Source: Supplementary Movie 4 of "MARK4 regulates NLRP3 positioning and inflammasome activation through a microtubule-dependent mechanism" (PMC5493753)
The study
The authors test whether MARK4, a kinase known to regulate microtubule dynamics, has a part in the behaviour of NLRP3, the sensor protein of an inflammasome (the complex that activates caspase-1 and IL-1β), in macrophages.

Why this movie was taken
To follow both proteins in the same living cell after an inflammasome stimulus. Human THP-1 cells, differentiated into macrophage-like cells with PMA, stably express Cherry-NLRP3 (red) and GFP-MARK4 (green) and were stimulated with nigericin (10 µM), which activates NLRP3. Three panels show one cell: NLRP3 (left), MARK4 (middle), merged (right). The white arrowhead in the merged panel marks the microtubule-organizing centre (MTOC), according to the caption; no separate MTOC or microtubule marker is shown. Live confocal imaging at 37 °C. The video covers 198.366 s; about 100 distinct frames suggests roughly 2 s per frame (inferred). Stated width 30.3 µm, probably per panel. No clock or scale bar is printed, and the delay between adding nigericin and the first frame is not stated.

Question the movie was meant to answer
After nigericin, how are NLRP3 and MARK4 distributed relative to each other and to the MTOC, and does this change over time?

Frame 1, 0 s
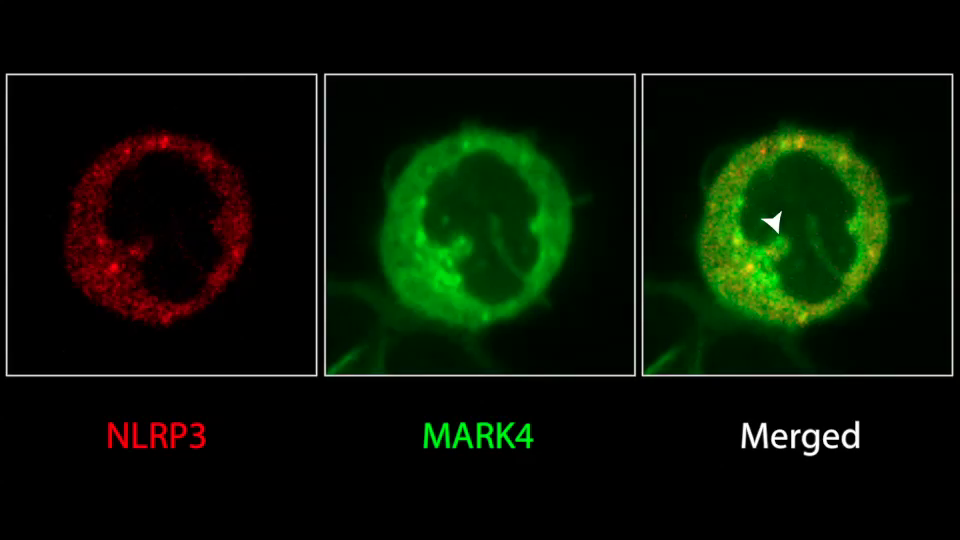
This macrophage carries NLRP3, a cytosolic danger sensor, and MARK4, a kinase that phosphorylates microtubule-associated proteins and that other work places on microtubules and at the centrosome. Nigericin exchanges potassium for protons across membranes; the resulting potassium loss is known to trigger NLRP3, which then oligomerises and recruits ASC and caspase-1, often into a single large perinuclear speck. Because microtubules converge on the MTOC, a kinase bound to them could help bring NLRP3 there, and the movie tests whether the two proteins gather together.

At this moment NLRP3 is still mostly dispersed: its signal is grainy throughout the cytoplasm, with a few small foci near the cell edge and beside the nucleus, but no dominant speck. Both proteins are largely excluded from the big, indented nucleus; the faint curved line of MARK4 across it is probably a fold of the nuclear envelope. MARK4 is already polarised, filling the cytoplasm and concentrating in the nuclear indentation, up to the arrowed MTOC. Some NLRP3 foci lie in or next to this MARK4-rich pocket, but others are far from it. Since nigericin was added an unknown time earlier, the small foci could be early assemblies or pre-existing membrane-associated NLRP3.

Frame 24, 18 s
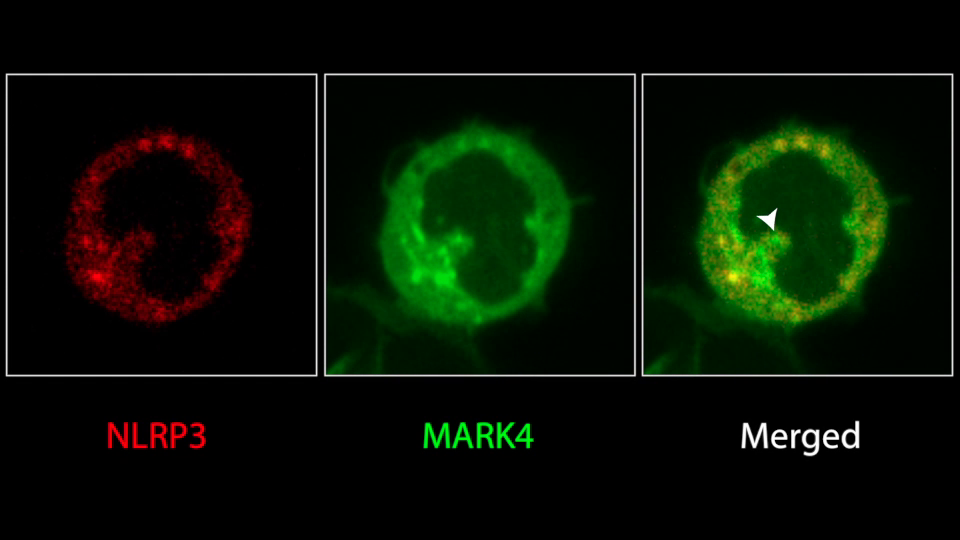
NLRP3 is beginning to clump together with MARK4, but on structures that lie away from the MTOC. At 8-10 s a brighter NLRP3 focus forms at the outer side of the MARK4-rich pocket, about 1.7 µm outward of the one seen at the start, and a discrete MARK4 spot appears at the same place and time. The two signals stay together to 18 s. At 8 s both positions hold NLRP3, so material may have moved outward, or a second cluster may have formed or entered focus beside the first. In the cytoplasmic rim across the nucleus, another NLRP3 focus sits with a MARK4 spot for most of this time. A shared membrane or microtubule-bound carrier would explain both pairs.

Elsewhere in the pocket MARK4 resolves into bright patches, one of them about 1 µm from the tip of the MTOC arrow; the strongest lies nearer the nucleus than the clump and has no matching NLRP3. Because the nuclear fold fades over the same period, a small focal shift could contribute. Small MARK4-free spots in the cytoplasm are probably vacuoles. Potassium loss may be promoting local NLRP3 assembly, but nothing is yet seen moving to the MTOC.

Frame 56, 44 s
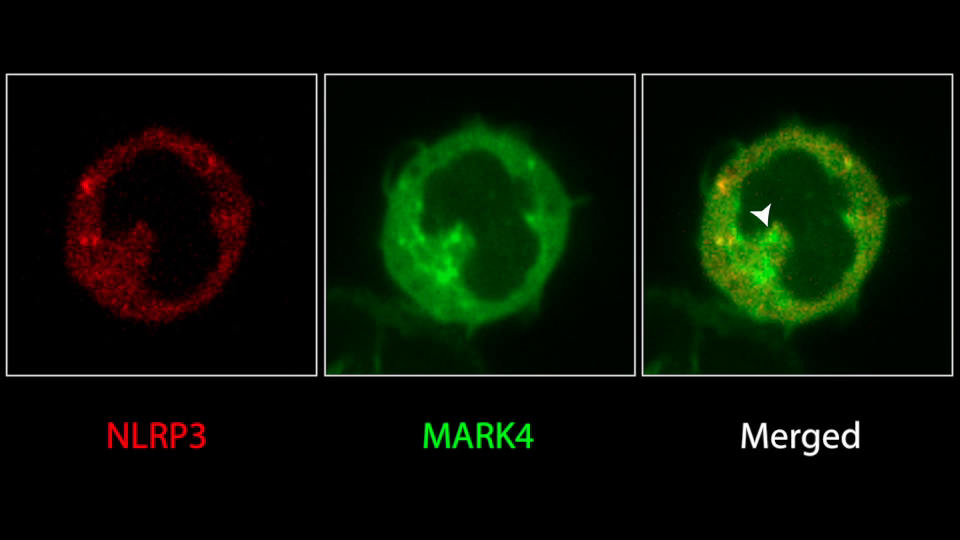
NLRP3 and MARK4 now ride together on mobile structures, but these travel along the cell edge or outward instead of to the MTOC. In the rim across the nucleus from the pocket, the double-positive focus rests from 20 to 26 s, shifts nearly 3 µm along the rim by 30 s, pauses and dims by 40 s, then sets off again, covering about 2 µm by 44 s. A weaker focus already lay near the end of the first step, so one might have faded as the other brightened; in the second step both signals appear at successive positions, which is better explained by one moving carrier. Pauses and runs at 0.5-1 µm/s fit motor-driven cargo on microtubules.

The focus beside the pocket detaches outward as a separate double-positive spot by 24 s and fades by 26-28 s, so it was not a stable speck. From 30 s the strongest NLRP3 foci lie along the nearby flank with weaker MARK4, while NLRP3 in the pocket is more even.

MARK4 meanwhile brightens in a small spot at the arrowed MTOC, from about 1.6 to 1.8 times the cytoplasmic level. Neither this spot nor the other bright pocket patches carry matching NLRP3 foci, which argues against simple signal bleed-through.

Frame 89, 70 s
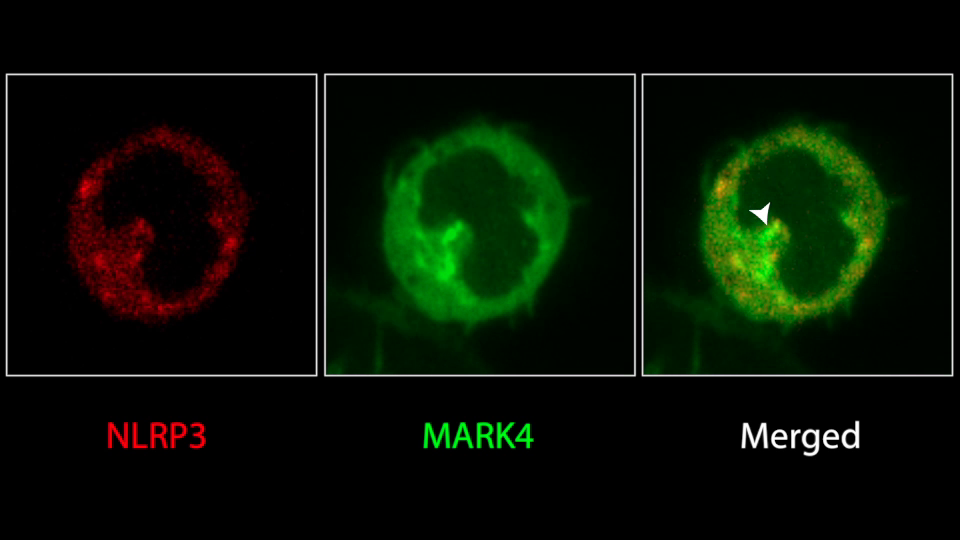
NLRP3 settles at the inner tip of the MARK4-rich pocket, beside the arrowed MTOC, although no large speck builds up. A focus is present there from about 52 s, peaks at 64-68 s and remains, dimmer, at 70 s. It keeps its place, so local capture fits better than arrival of one travelling cluster, though passage through the focal plane would also fit. Deep in the pocket's outer part, another NLRP3 focus overlaps strong MARK4 at 58-62 s and is gone by 66 s.

MARK4's spot at the MTOC keeps brightening and stretches toward the same tip, becoming a continuous, elongated structure along the nuclear edge, perhaps kinase on rearranging membranes or microtubules.

In the rim, the double-positive focus runs on for about 2.5 µm between 44 and 48 s, roughly 0.6 µm/s, then largely stops. It circles the nucleus without coming nearer the MTOC, so shared movement is not necessarily delivery there. A second rim focus holds one site with a MARK4 spot from about 46 s. By contrast, the NLRP3 focus on the upper flank stays nearly fixed with only weak MARK4 enrichment, possibly on a stationary organelle.

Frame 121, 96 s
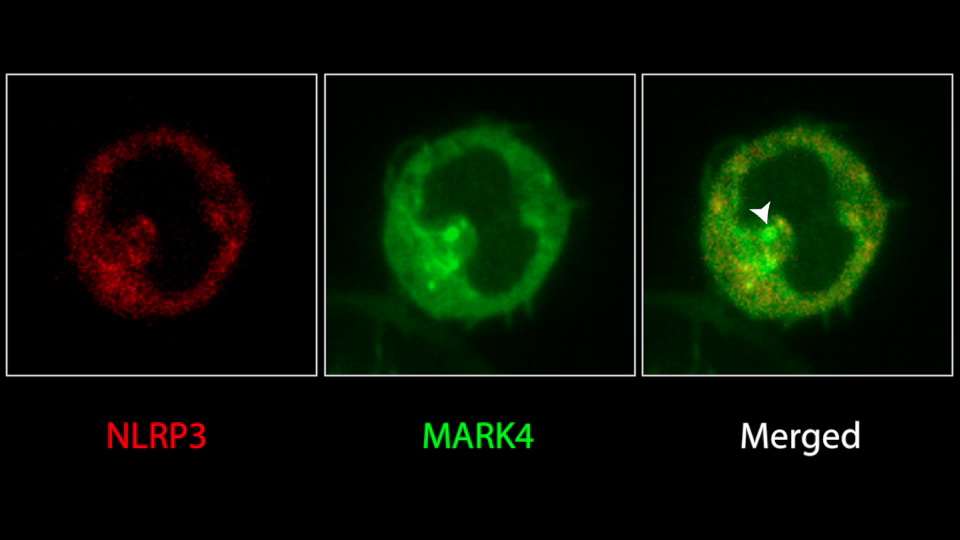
NLRP3 keeps its focus beside the MTOC while more of it gathers in the outer part of the MARK4-rich pocket, yet still without a dominant speck. The focus at the pocket's inner tip persists at one site through 96 s, varying in brightness. From about 72 s it overlaps a small MARK4 spot but sits just beside the brightest one, so NLRP3 may be held on neighbouring pericentrosomal membrane. A second NLRP3 focus shows briefly on the pocket's nuclear side at 76-80 s.

MARK4's elongated structure separates into this small tip spot and a compact body about 1.5 µm across near the arrowed MTOC, now about twice as bright as the cytoplasm; the kinase may be accumulating, or the structure may be coming into focus. In the outer pocket, NLRP3 foci appear at 86-90 s, then give way to a broader NLRP3-rich patch in which a new MARK4 spot forms at 92-96 s, suggesting loose clustering more than one growing assembly.

The upper-flank focus, nearly fixed before, creeps roughly 1.7 µm along the cell edge toward the pocket side, much slower than typical sustained motor transport. Paired foci in the opposite rim vary in brightness but keep their sites, so recruitment to the MTOC is partial.

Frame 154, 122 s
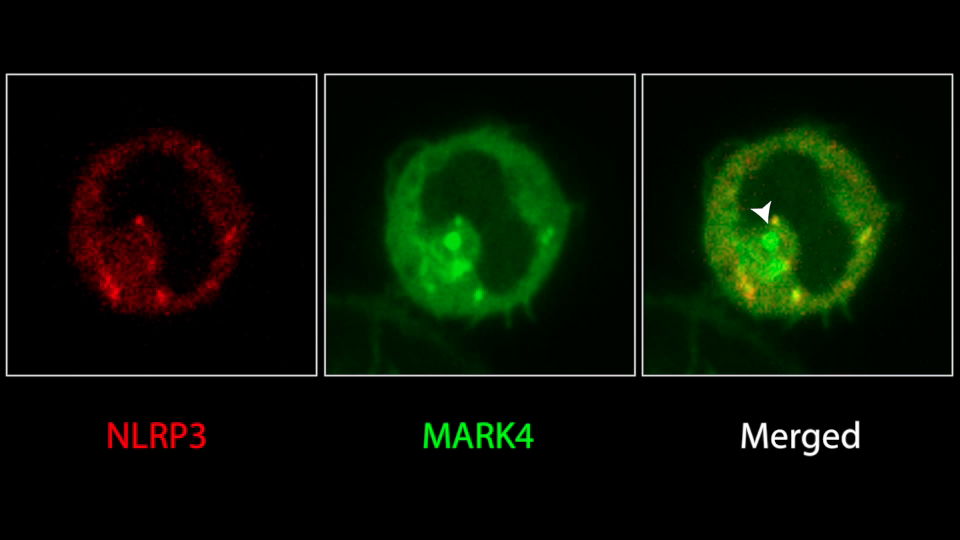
NLRP3 is now held at several sites at once, most of them carrying MARK4, and it is becoming richer on the MTOC side of the cell, though not in one speck. Averaged over this interval, its mean level in the cytoplasm around the pocket is about 1.3 times that elsewhere, against 1.1 at the start. The focus at the pocket's inner tip persists and by 122 s is small, compact and matched by a small MARK4 spot. The brightest MARK4 body, probably the centrosome or material around it, lies about 2 µm deeper without a matching NLRP3 focus. NLRP3 instead sits around it, with a second focus on the pocket's nuclear side from about 104 s that varies in strength, which would fit capture on surrounding membranes.

In the outer pocket, the loose NLRP3 patch sharpens into a short strip along the cell edge. A paired focus in the opposite rim stays near one site from about 105 s. At 119-122 s a bright double-positive focus appears where rim meets pocket; a weaker one moved about 1.5 µm along the rim toward that place at 112-114 s but was lost in between, so inward transport is likely but not proven. The upper-flank focus fades by about 102 s, having dispersed or left focus.

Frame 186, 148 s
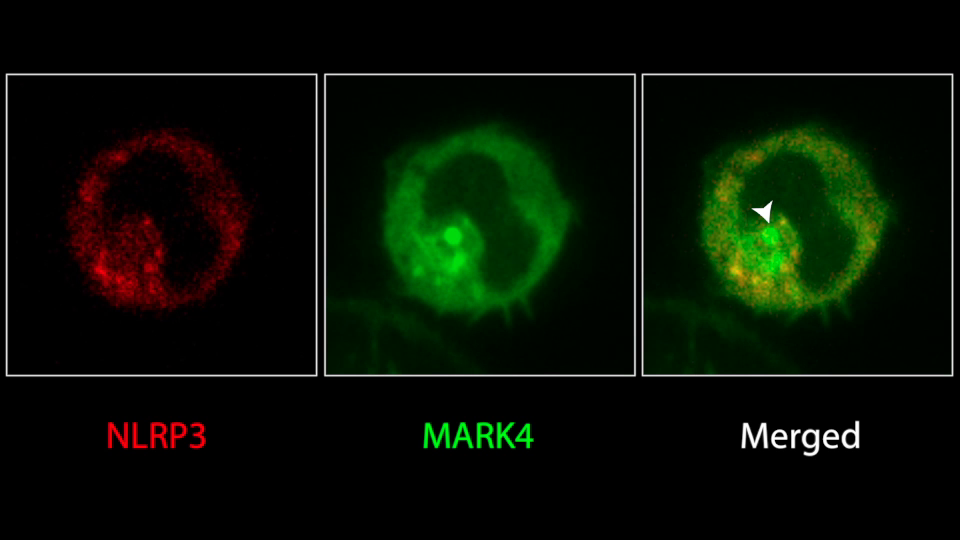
NLRP3 continues to build up on the MTOC side of the cell, chiefly in the outer pocket, while individual NLRP3-MARK4 clusters form and disperse within seconds and none forms on the MARK4 body at the MTOC. Its mean level around the pocket reaches about 1.4 times that elsewhere. The clearest cluster is on the upper flank, far from the MTOC: NLRP3 and MARK4 become distinct there together at 126-128 s, dip, and are both bright from 131 to 146 s before the compact spot is lost by 148 s. Neither protein clearly arrives first, so they probably share a carrier or assemble jointly; a membrane carrier entering and leaving the focal plane would look similar. The pair shifts less than 1 µm, slightly outward, so it is not being carried inward.

The double-positive focus at the rim-pocket junction dims by 126 s after a shift of about 1 µm, then returns at 138-144 s, so the site is used again. Inside the outer pocket, a small NLRP3 focus with its own MARK4 spot appears at 135-142 s. The opposite-rim pair weakens, recovers by 139 s and fades again. NLRP3 at the pocket tip persists but dims, while the MARK4 body stays bright and compact, still without a matching NLRP3 focus.

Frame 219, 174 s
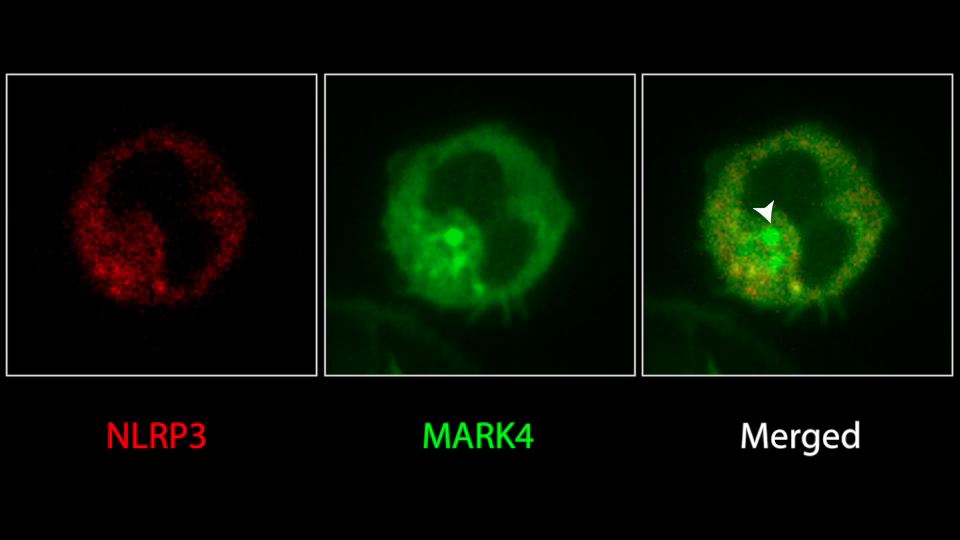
NLRP3 loses its focus beside the MTOC but does not spread back through the cell: its level around the pocket is now about 1.5 times that elsewhere. The tip focus shifts about 1 µm along the pocket's nuclear edge at 150-158 s, still paired with a small MARK4 spot, and is lost by 166 s although the bright MARK4 body beside it persists. Abundant MARK4 nearby is therefore not enough to retain NLRP3 there. Farther along the same edge, an NLRP3 focus holds from about 147 to 171 s with little MARK4, so NLRP3 can cluster without it.

On the upper flank, NLRP3 moves about 3 µm along the cell toward the pocket between 150 and 171 s as a diffuse cluster with weak MARK4, coming nearer the MTOC. At roughly 0.15 µm/s this is slower than typical motor runs and may be drift on a moving organelle. The opposite-rim focus fades after about 158 s.

The rim-pocket junction brightens in both proteins at 150-154, 164 and 171-174 s, with weaker phases between. It stays over 5 µm from the MARK4 body, perhaps on a membrane where both proteins exchange or which moves through focus.

By 174 s the outer-pocket patch is less bright. The section through the nucleus has shrunk by about a third since the start and looks deeply divided, so a focal shift or change in cell shape, with some bleaching, could contribute.

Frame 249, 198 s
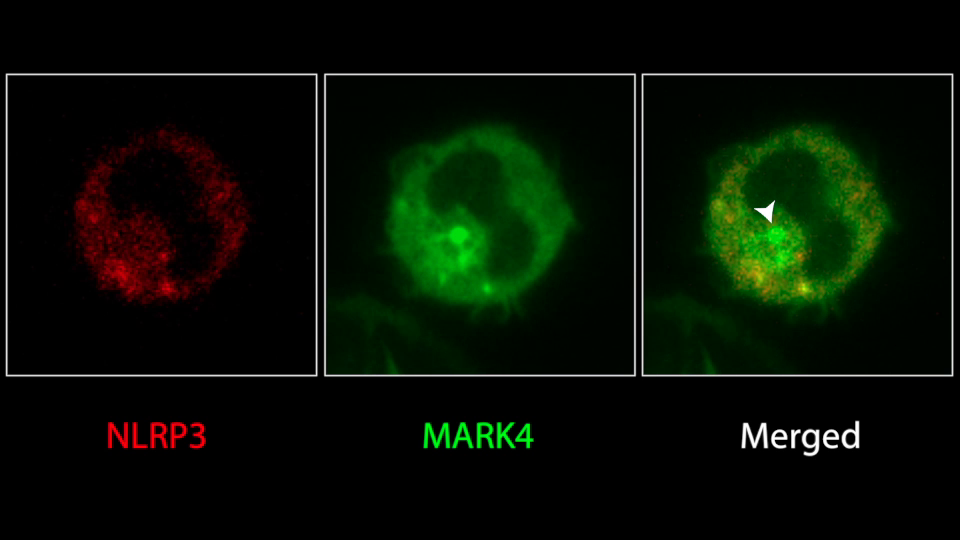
NLRP3 ends the movie enriched on the MTOC side of the cell but gathered at several places around the MARK4-rich pocket, not in one speck at the MTOC. Its level around the pocket stays about 1.5 times that elsewhere. NLRP3 keeps a focus at the rim-pocket junction throughout, and MARK4 there dims at about 182-186 s, then both are bright at 194 s. This site now looks like a lasting shared structure, still about 6 µm from the MARK4 body. On the upper flank, a double-positive focus appears at 182 s and is lost by 190 s, leaving a broader NLRP3 patch.

From about 178 s NLRP3 also has a recurring focus on the pocket's nuclear side, about 3 µm from the MARK4 body and with little MARK4 of its own. The outer-pocket patch has tightened again by 198 s.

MARK4 at the MTOC has risen from about 1.4 to 2.3 times the cytoplasmic level over the movie, a low estimate because its signal is saturated by now. NLRP3 joins it only at scattered sites, probably on membranes. The two proteins were seen travelling together, but along the cell rim; delivery into the MTOC was not seen. In other work on THP-1 cells, NLRP3 specks form both at and away from the MTOC (PMC13226650), and a later speck here cannot be excluded.

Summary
Nigericin drives potassium out of macrophages, which is known to activate NLRP3. MARK4, which acts on microtubule-associated proteins, could help move NLRP3 along microtubules toward the MTOC. At 0 s NLRP3 was mostly dispersed with small foci, while MARK4 was already enriched in the nuclear indentation beside the arrowed MTOC. Most bright NLRP3 foci carried a MARK4 spot, and one such pair ran along the cell rim with pauses at 0.5-1 µm/s (26-30 and 40-48 s), without approaching the MTOC. NLRP3 held a focus at the pocket tip, beside the MTOC, from about 52 s to 162 s. Meanwhile a MARK4 spot present at the MTOC from the start steadily brightened and rounded into a compact body, from about 1.4 to 2.3 times the cytoplasmic level, without a matching NLRP3 focus. NLRP3 instead became richer around it, from 1.1 to about 1.5 times its level elsewhere, in the outer pocket, on the pocket's nuclear side and at a rim-pocket junction shared with MARK4. Other clusters came and went within seconds. No single dominant speck formed. The nuclear section shrank by a third, so a focal shift or change in cell shape, with some bleaching, may contribute to these changes.

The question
The movie answers this partly. NLRP3 and MARK4 coincide at many foci, including the travelling rim pair (20-48 s), the pocket tip (about 72-158 s), the upper flank (127-146 s) and the rim-pocket junction (119-122, 138-144 and, on and off, 150-198 s). Some NLRP3 foci, such as those on the pocket's nuclear side after 147 s, carry little MARK4. The overall distributions differ: MARK4 concentrates at the arrowed MTOC, whereas NLRP3 remains spread through the cytoplasm with foci around it. Both change over time: MARK4 accumulates at the MTOC, and NLRP3 shifts toward that side of the cell, mostly after about 80 s. The two proteins do move together, but the clear runs follow the rim, and sustained delivery into the MTOC is not visible. One cell, one focal plane and no unstimulated or MARK4-deficient control cannot show that nigericin or MARK4 causes these changes.

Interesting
MARK4 at the MTOC brightens through most of the movie, forming a round body about 2 µm across. It could be recruitment to pericentrosomal material or the centrosome coming into focus as the nuclear section shrinks. I am confident of the rise, not the cause. Z-stacks with a centrin or pericentrin marker, with and without nigericin, would separate these.

The rim pair stops and runs with NLRP3 and MARK4 together, as a shared motor-driven carrier would. On the upper flank the two also appear and vanish together, with no clear order. I am fairly confident of the shared movement, less so that it is on microtubules, which are unlabelled here. Faster volumetric imaging with a microtubule marker, nocodazole, and MARK4 knockout or kinase-dead mutants would test this.

The rim-pocket junction keeps regaining both proteins from 119 to 198 s while remaining over 5 µm from the MARK4 body. It may be a membrane platform; other work finds NLRP3 on dispersed trans-Golgi (PMC9402428) or endosomal membranes (PMC9810532). I am fairly sure the site recurs, less sure of its identity. Golgi, endosome and mitochondrial markers, plus photobleaching recovery, would test membrane identity and exchange.

